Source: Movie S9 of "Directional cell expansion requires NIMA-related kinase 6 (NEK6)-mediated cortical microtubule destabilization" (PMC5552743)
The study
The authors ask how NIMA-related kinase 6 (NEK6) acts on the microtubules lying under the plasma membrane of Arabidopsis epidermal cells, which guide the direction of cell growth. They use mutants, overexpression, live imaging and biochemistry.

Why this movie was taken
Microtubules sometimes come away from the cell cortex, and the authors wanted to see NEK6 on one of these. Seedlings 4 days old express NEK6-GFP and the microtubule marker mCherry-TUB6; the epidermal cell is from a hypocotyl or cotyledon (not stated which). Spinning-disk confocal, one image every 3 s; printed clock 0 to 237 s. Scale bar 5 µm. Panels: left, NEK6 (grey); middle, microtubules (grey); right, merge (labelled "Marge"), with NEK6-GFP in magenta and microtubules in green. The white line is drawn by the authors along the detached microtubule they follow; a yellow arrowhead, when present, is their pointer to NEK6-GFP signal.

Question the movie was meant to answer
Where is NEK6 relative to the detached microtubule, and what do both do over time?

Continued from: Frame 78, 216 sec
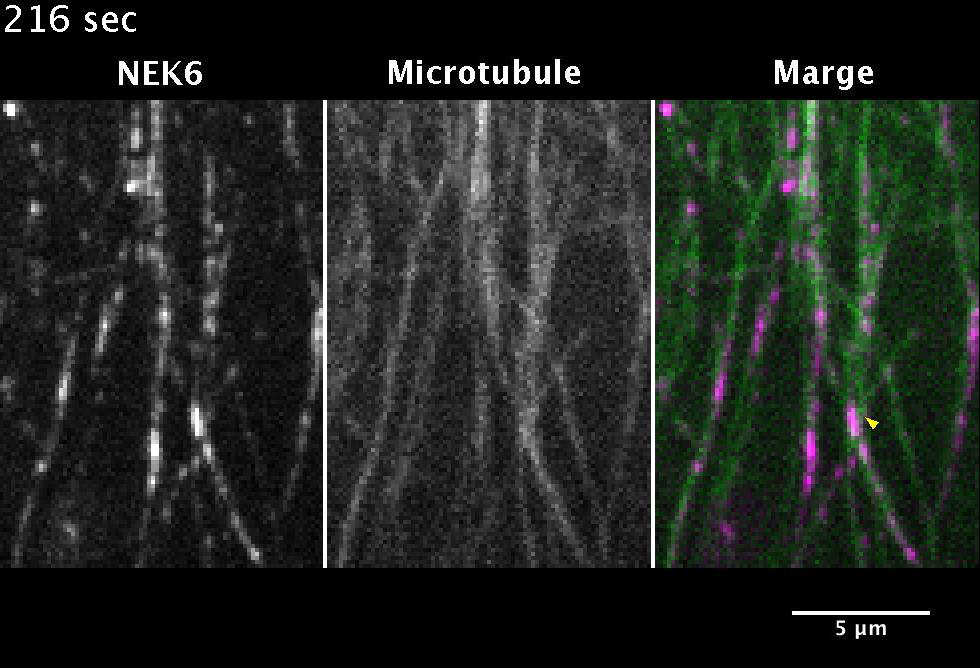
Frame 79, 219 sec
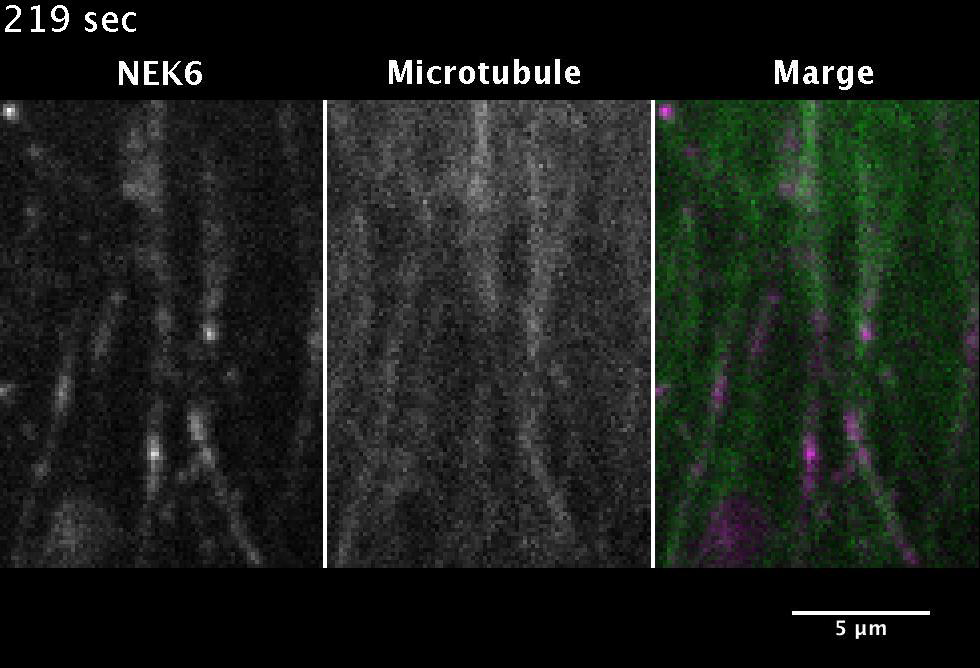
NEK6 stays on the neighbouring oblique microtubule where the followed punctum merged. The streak there keeps its place and shape at 219 s, and no separate punctum or strand springs back toward the old position. That fits NEK6 remaining at the site after the loose microtubule was lost or relocated, but it is weak evidence. Both channels blur in this frame, and the rounded NEK6 haze lower in the cell, present since the start, strengthens again, so the focal plane has probably shifted and a thin strand would be hard to see. The fading of fine microtubules and of NEK6 across the array should therefore not be read as disassembly or release.

Against this general dimming, NEK6 on the bundle just above the streak stands out as one compact spot, where it was more spread out at 216 s. NEK6 may be gathering locally, but a single blurred frame cannot separate that from focus or noise.

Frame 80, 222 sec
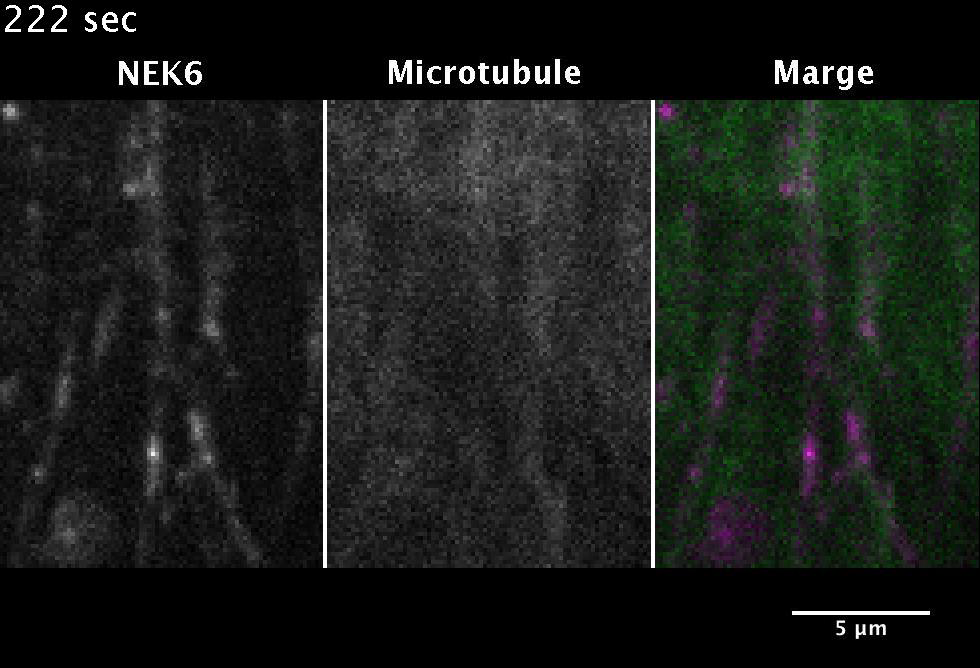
NEK6 keeps outlining the array while the microtubule signal fades almost everywhere at once. This is very unlikely to be disassembly, because unrelated microtubules dim together within 3 s and NEK6 still forms lines along their former paths. A further focal shift is the likelier cause, affecting the two channels unequally, so NEK6 is for now the better guide to where polymer probably remains.

The NEK6 streak where the followed punctum merged holds its place, and no separate punctum returns. A short, faint NEK6 spur still runs from its lower part toward the central track. It was already there before the merger, as a small row of spots at the fork below the streak, so it is not debris of the loose polymer. The compact spot on the bundle above is dimmer but keeps its place, still the brightest point of its line, so NEK6 there has not visibly dispersed. The rounded NEK6 haze lower in the cell persists, which fits cytoplasmic or organelle-associated material beneath the cortex.

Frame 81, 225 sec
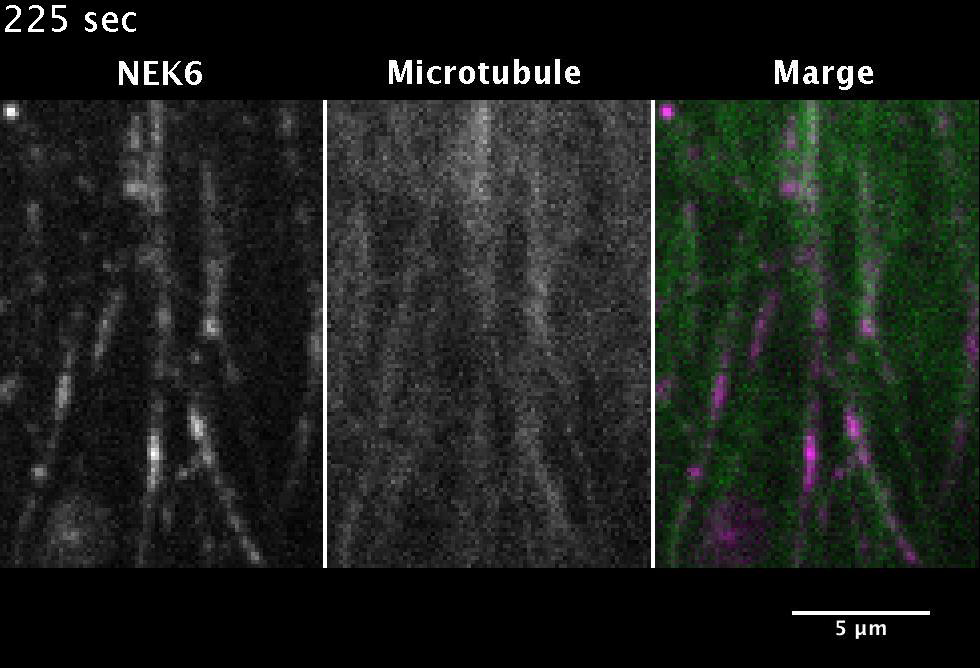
The array was intact during the dimming at 222 s. By 225 s, microtubules reappear together along the paths NEK6 had kept marking, including the upper bundle, the central track's upper part and the oblique microtubule below. Unrelated polymers cannot plausibly all regrow on the same paths in 3 s, so this supports a focal shift. The middle of the central track stays weak in microtubule signal while NEK6 continues through it, so polymer there may be sparse, though the noise prevents certainty.

NEK6 still holds its place on the oblique microtubule where the followed punctum merged, and no punctum returns to its earlier position. The spur from that streak toward the central track is sharper again and ends in a small spot. NEK6 has marked this fork since the first minute, when a faint microtubule could be traced along it. None is resolved beneath the spur now, so either a dim polymer persists or NEK6 has outlasted it there.

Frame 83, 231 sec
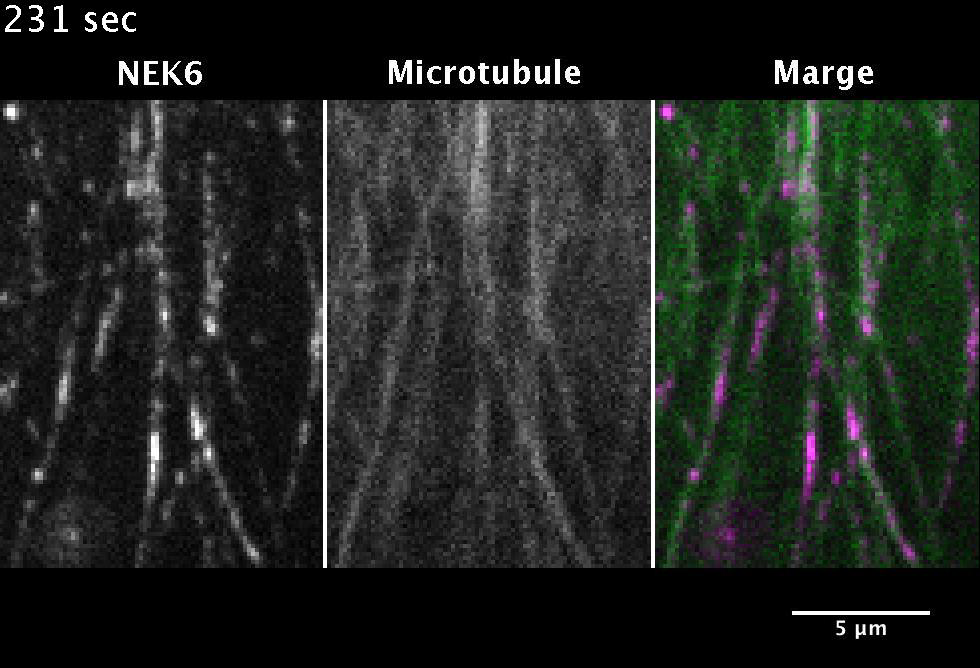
The cortical array is still there, and the loosened microtubule does not return to view. By 231 s unrelated microtubules are sharp again along their old paths, so the fading around 222 s was a focal shift. The middle of the central track is traceable again as well, which weakens the suggestion of sparse polymer there. Despite this clearer view, no strand or punctum occupies the followed microtubule's earlier position, so lasting loss or relocation now looks more likely, although its end was never clearly resolved.

NEK6 keeps its streak on the neighbouring oblique microtubule, and the small spots of the spur beside it barely move. On the bundle above, the compact NEK6 spot also stays, where a microtubule bends away from the bundle toward the far side. NEK6 thus marks a fork here too, as at the streak, though whether it holds the polymers together cannot be told.

Higher up, a faint, nearly transverse strand reaches the track at 228 to 231 s. It may be another stray microtubule, with sparse NEK6 near its junction.

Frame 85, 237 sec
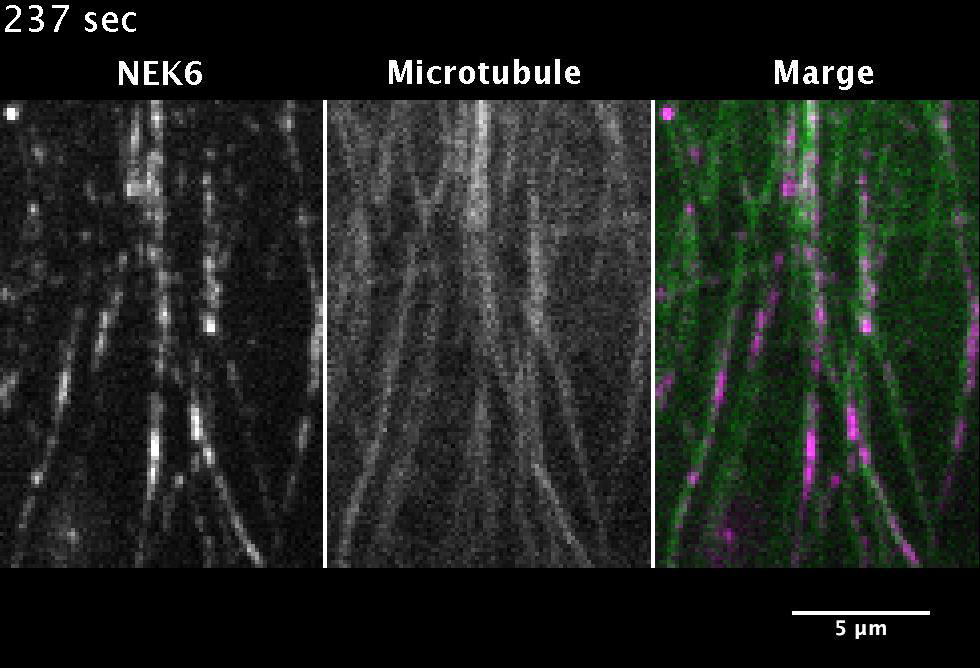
NEK6 has settled into a stable pattern, and the loosened microtubule has not come back by the end of the movie. Neighbouring microtubules become sharper by 237 s, including the oblique one carrying the NEK6 streak and the one diverging from the bundle above, yet no strand returns to the followed path. Lasting loss or relocation therefore remains the better reading, with its end never clearly resolved. The NEK6 spots beside the streak stay put to the end, as does the compact spot where the bundle forks.

Elsewhere, a faint, nearly transverse strand projects from the microtubule bearing the far NEK6 patch at 234 s and more weakly at 237 s, with no clear NEK6 along it. NEK6 therefore need not mark every misaligned polymer at detectable levels.

Overall, NEK6 accompanies stray microtubules, moves with parts of them that retract, and stays at contact sites. Loss sometimes follows, but this movie cannot show that NEK6 causes it.

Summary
Cortical microtubules in this epidermal cell form a roughly parallel array, and NEK6 decorates it unevenly as puncta and streaks. At 0 s one microtubule bows away from the central track, and by 15 s it can no longer be followed. Other loose stretches then bend and cross the track, one remaining traceable from about 30 to 66 s, while most NEK6 clusters barely move. A small NEK6 punctum travels at about 10 µm/min and joins one cluster by 33 s. A NEK6-lined link between that cluster and the track, visible from 75 s, breaks from the cluster at 96 s and retracts to a NEK6 spot that is gone by 102 s. From 135-141 s another loose strand swings out from the crossover with a NEK6 punctum on it. The punctum probably swings in and back with this strand (174-189 s), then moves toward the crossover and merges with a neighbouring streak at 207-216 s. The strand does not return by 237 s, although neighbouring microtubules are sharp. The array-wide fading around 222 s was a focal shift. The array itself persists, so any losses were local.

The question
The movie answers this partly. NEK6 appears as discrete puncta on detached microtubules and at their contacts with the array, sometimes as a faint line along them (75-93 s). The clearest association is the followed punctum, on the outer part of the loose strand at 141-171 s and again at 189-204 s. It probably moves with the strand, and its distance from the crossover falls from about 2.7 to about 0.5 µm between 207 and 213 s. That is roughly 20 µm/min, close to plus-end shrinkage in Arabidopsis cotyledon cells (about 19 µm/min; PMC5443160). The authors read it as NEK6 on a shrinking end, and their companion movies mark NEK6 at shrinking plus and minus ends. The rate and the later absence of the strand fit that. Here faint polymer seems to reach slightly past the punctum, and the tip is not resolved as it moves, so swinging or relocation is not excluded. Without a mutant comparison, NEK6-driven depolymerisation is unproven.

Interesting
Moving NEK6 joins stationary NEK6 (27-33 s, 150-171 s and 207-216 s). Shrinking ends may sweep the kinase into clusters. In the first case polymer signal is lost behind the moving punctum, and at 96-99 s NEK6 condenses on a retracting link, so this is moderately supported. Faster imaging with a brighter tubulin marker, plus microtubule stabilisation, would test it.

NEK6 does not scale with polymer. The lower central track carries strong NEK6 on weak microtubule signal, while the bright upper bundle carries proportionally less (60 and 237 s). NEK6 may prefer certain lattice states or exclude other proteins. I am moderately sure, since focus affects the channels unequally. Ratio imaging with an independent microtubule marker, and NEK6 binding to defined lattices in vitro, would help.

A row of small NEK6 spots marks the fork below the neighbouring streak from the first minute to the end, although its microtubule is traceable only early on. NEK6 may be held at the cortex after polymer loss, perhaps marking a site for reuse. Confidence is low, because a single microtubule could be hidden. Oryzalin treatment, followed by washout, would show whether such spots persist and where microtubules regrow.

